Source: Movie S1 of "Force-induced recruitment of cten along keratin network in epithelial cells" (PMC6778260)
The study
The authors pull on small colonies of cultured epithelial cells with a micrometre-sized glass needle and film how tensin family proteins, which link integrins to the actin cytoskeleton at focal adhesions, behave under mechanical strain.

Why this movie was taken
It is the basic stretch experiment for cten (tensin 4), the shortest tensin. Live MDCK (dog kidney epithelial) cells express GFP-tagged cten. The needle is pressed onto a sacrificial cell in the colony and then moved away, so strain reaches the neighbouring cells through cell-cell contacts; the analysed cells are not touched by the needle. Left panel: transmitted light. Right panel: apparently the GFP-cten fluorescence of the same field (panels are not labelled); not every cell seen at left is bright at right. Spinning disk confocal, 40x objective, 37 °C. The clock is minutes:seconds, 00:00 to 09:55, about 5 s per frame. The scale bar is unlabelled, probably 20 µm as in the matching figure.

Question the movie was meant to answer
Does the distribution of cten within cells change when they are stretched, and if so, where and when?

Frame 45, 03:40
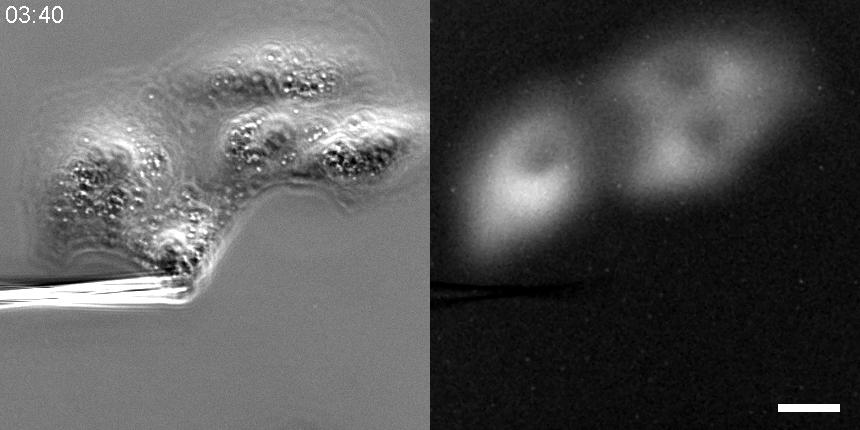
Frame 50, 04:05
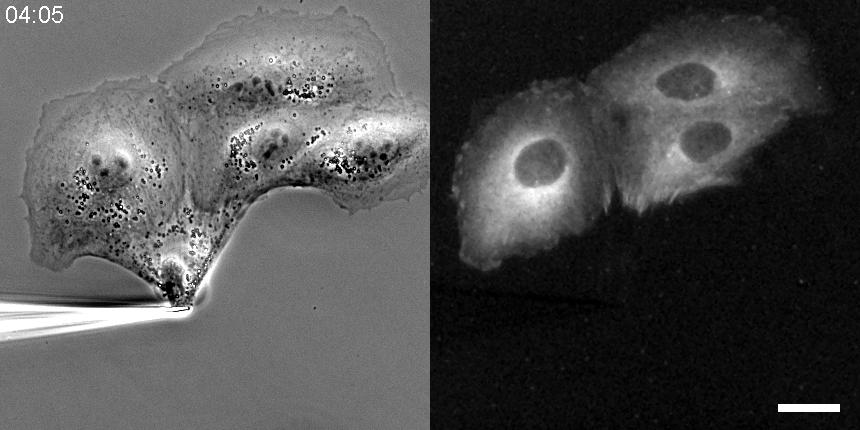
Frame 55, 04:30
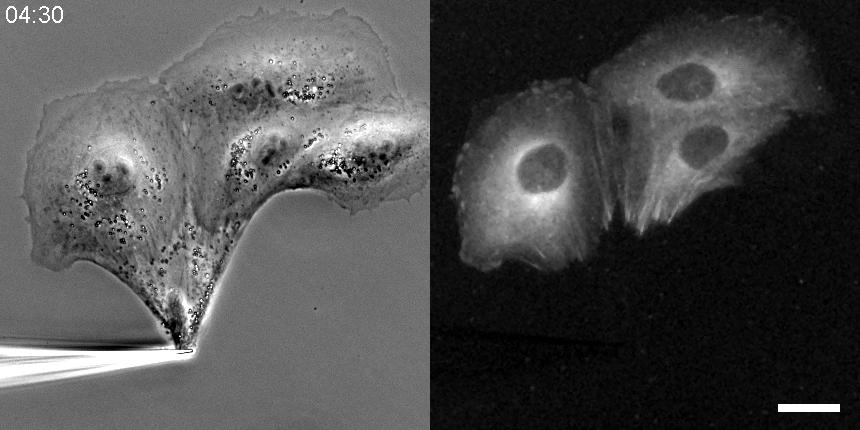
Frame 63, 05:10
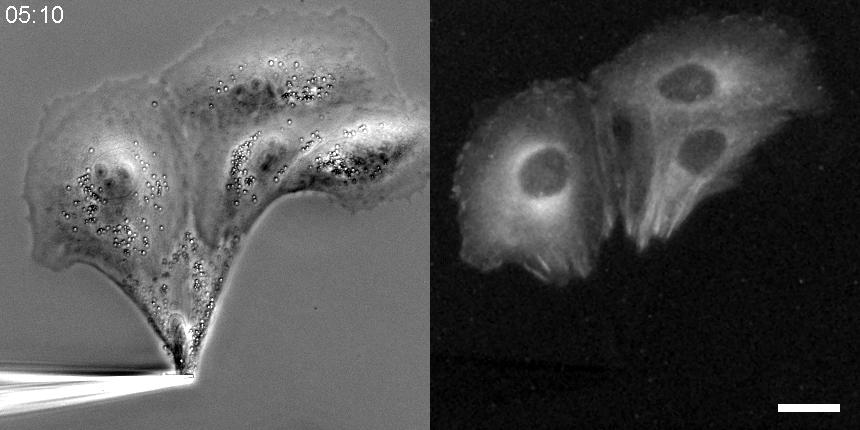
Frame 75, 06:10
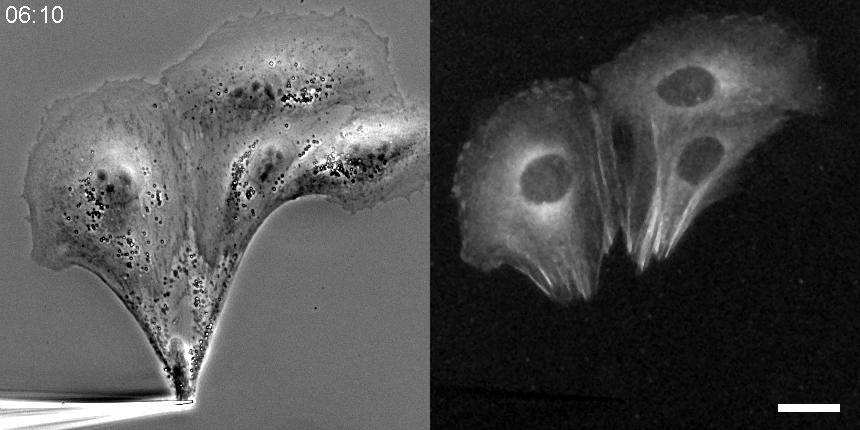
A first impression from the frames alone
Cytosolic cten gathers on long needle-pointing fibres instead of on the adhesions at the far margins. Seen: GFP-cten is smooth with faint marginal spots until about 03:30. Short streaks are present by 03:50-04:05, lines by 04:30 and bright straight cables by 06:10, all pointing at the needle, and the outer ends of the lines travel micrometres with the yielding margin. Far-margin spots show no clear gain. Established: cten lacks the N-terminal actin-binding region of the longer tensins. Inference: stretch creates or exposes binding sites on a cable anchored at junctions, keratin being more likely than actin. An adhesion protein moving onto such a cable within minutes is not what its usual role predicts.

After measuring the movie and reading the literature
Pulling gathers cten onto keratin fibres: already reported
When a neighbouring cell is pulled with a needle, the adhesion protein cten lines up on internal fibres pointing at the pull, mainly keratin fibres, which is the headline result of the source paper.

What is untested comes first. Nothing I opened tests whether force exposes a cten-binding site on keratin, and I saw no free-GFP control. This movie carries no actin or keratin marker, so the nature of its fibres is inferred from sister movies.

The observation is real in 2 of the 3 fluorescent cells, the two next to the pull; the farther cell stays smooth. Detected line length was under 100 pixels before frame 43, 265 at frame 48 and 986 at frame 75, and the lines turn towards the needle. They gain absolute brightness while total signal falls about a quarter, so dimming or thinning alone does not explain them. Far-left marginal spots do not gain.

The stated onset is weaker. Frames 44-46 are out of focus, frame 47 returns sharper in the unpulled area too, and faint combs exist at frames 41-43. The first streaks at 03:50 are partly a refocus effect; the later growth is not.

The guess of keratin over actin holds in the paper's own experiments. Cten fibres are clear in 3 of 3 opened movies with keratin not depleted, including one in cytochalasin D. They are weak in the keratin-8-reduced movie, and tensin 1 forms no long network. In stretched frames away from cell edges, cten follows keratin 18 at r = 0.59-0.66 and F-tractin at only 0.18-0.21. Against this, cten does overlap actin in a peripheral bundle, and keratin 8 reduction lowers the fibres without removing them. My comparisons rest on one movie per condition with strain unmatched; the paper plots 18-28 measurements per condition.

I also asked whether cten already sits on keratin before stretch. A raw correlation in Movie S7 suggested so, but it fell to about 0.3 after the nucleus and edges were masked, the same as F-tractin gives, so I do not keep it.

None of this is new. The paper is titled 'Force-induced recruitment of cten along keratin network in epithelial cells'. Fig. 1A shows this movie, Fig. 1D the unchanged adhesions and Fig. 1E-J the actin and keratin tests, and the text proposes cryptic binding sites or an intermediary protein without testing them. The nearest other paper I opened describes epiplakin switching from diffuse to keratin-bound under calcium-raising stress. The first reader recovered the headline result, and its likely scaffold, from still frames.

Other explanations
(1) Actin stress fibres as main scaffold: about 0.05. For: peripheral bundle overlaps cten. Against: fibres form in cytochalasin D, interior F-tractin correlation near its shifted control. (2) Thinning, thickness or non-specific bundling making any GFP look fibrous: about 0.05. For: cell medians fall, and no free-GFP control was seen. Against: absolute fibre signal rises; tensin 1-GFP in one strongly stretched cell makes no long network, though some short segments are counted. (3) Refocus only: excluded for growth to frame 75, not for the first streaks. (4) Bundling of keratin that already carried cten: not excluded as a contributor. Its support weakened when tested: the pre-stretch S7 correlation of 0.43-0.46 falls to 0.26-0.31 once nucleus and edges are masked, no higher than F-tractin with the same kind of mask (0.25-0.33), so it is not keratin-specific.

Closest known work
PMC6778260 (opened): same movie, same observation, same keratin conclusion, same suggestion of exposed sites. Nothing biological is left as new; only my note on the refocus at frame 47 is extra. PMC9563781 (opened in passages): epiplakin goes within minutes from diffuse to keratin-bound under calcium-raising stress; different protein and trigger, no needle pull. PMC13558057 (not opened, abstract only): stretched epithelia bundle keratin slowly; no cten in the opening. PMC3749209 (not opened, abstract only): paxillin and zyxin go to strained actin stress fibres; on actin, not keratin.

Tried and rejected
Low-threshold ridge fraction: focus-sensitive, rose in unpulled area too. Mean intensity on detected lines: dominated by edges before stretch. Pre-stretch cten-keratin association: looked promising (r = 0.43-0.50), not keratin-specific after masking. Searches for another report of cten on keratin found only the source paper.

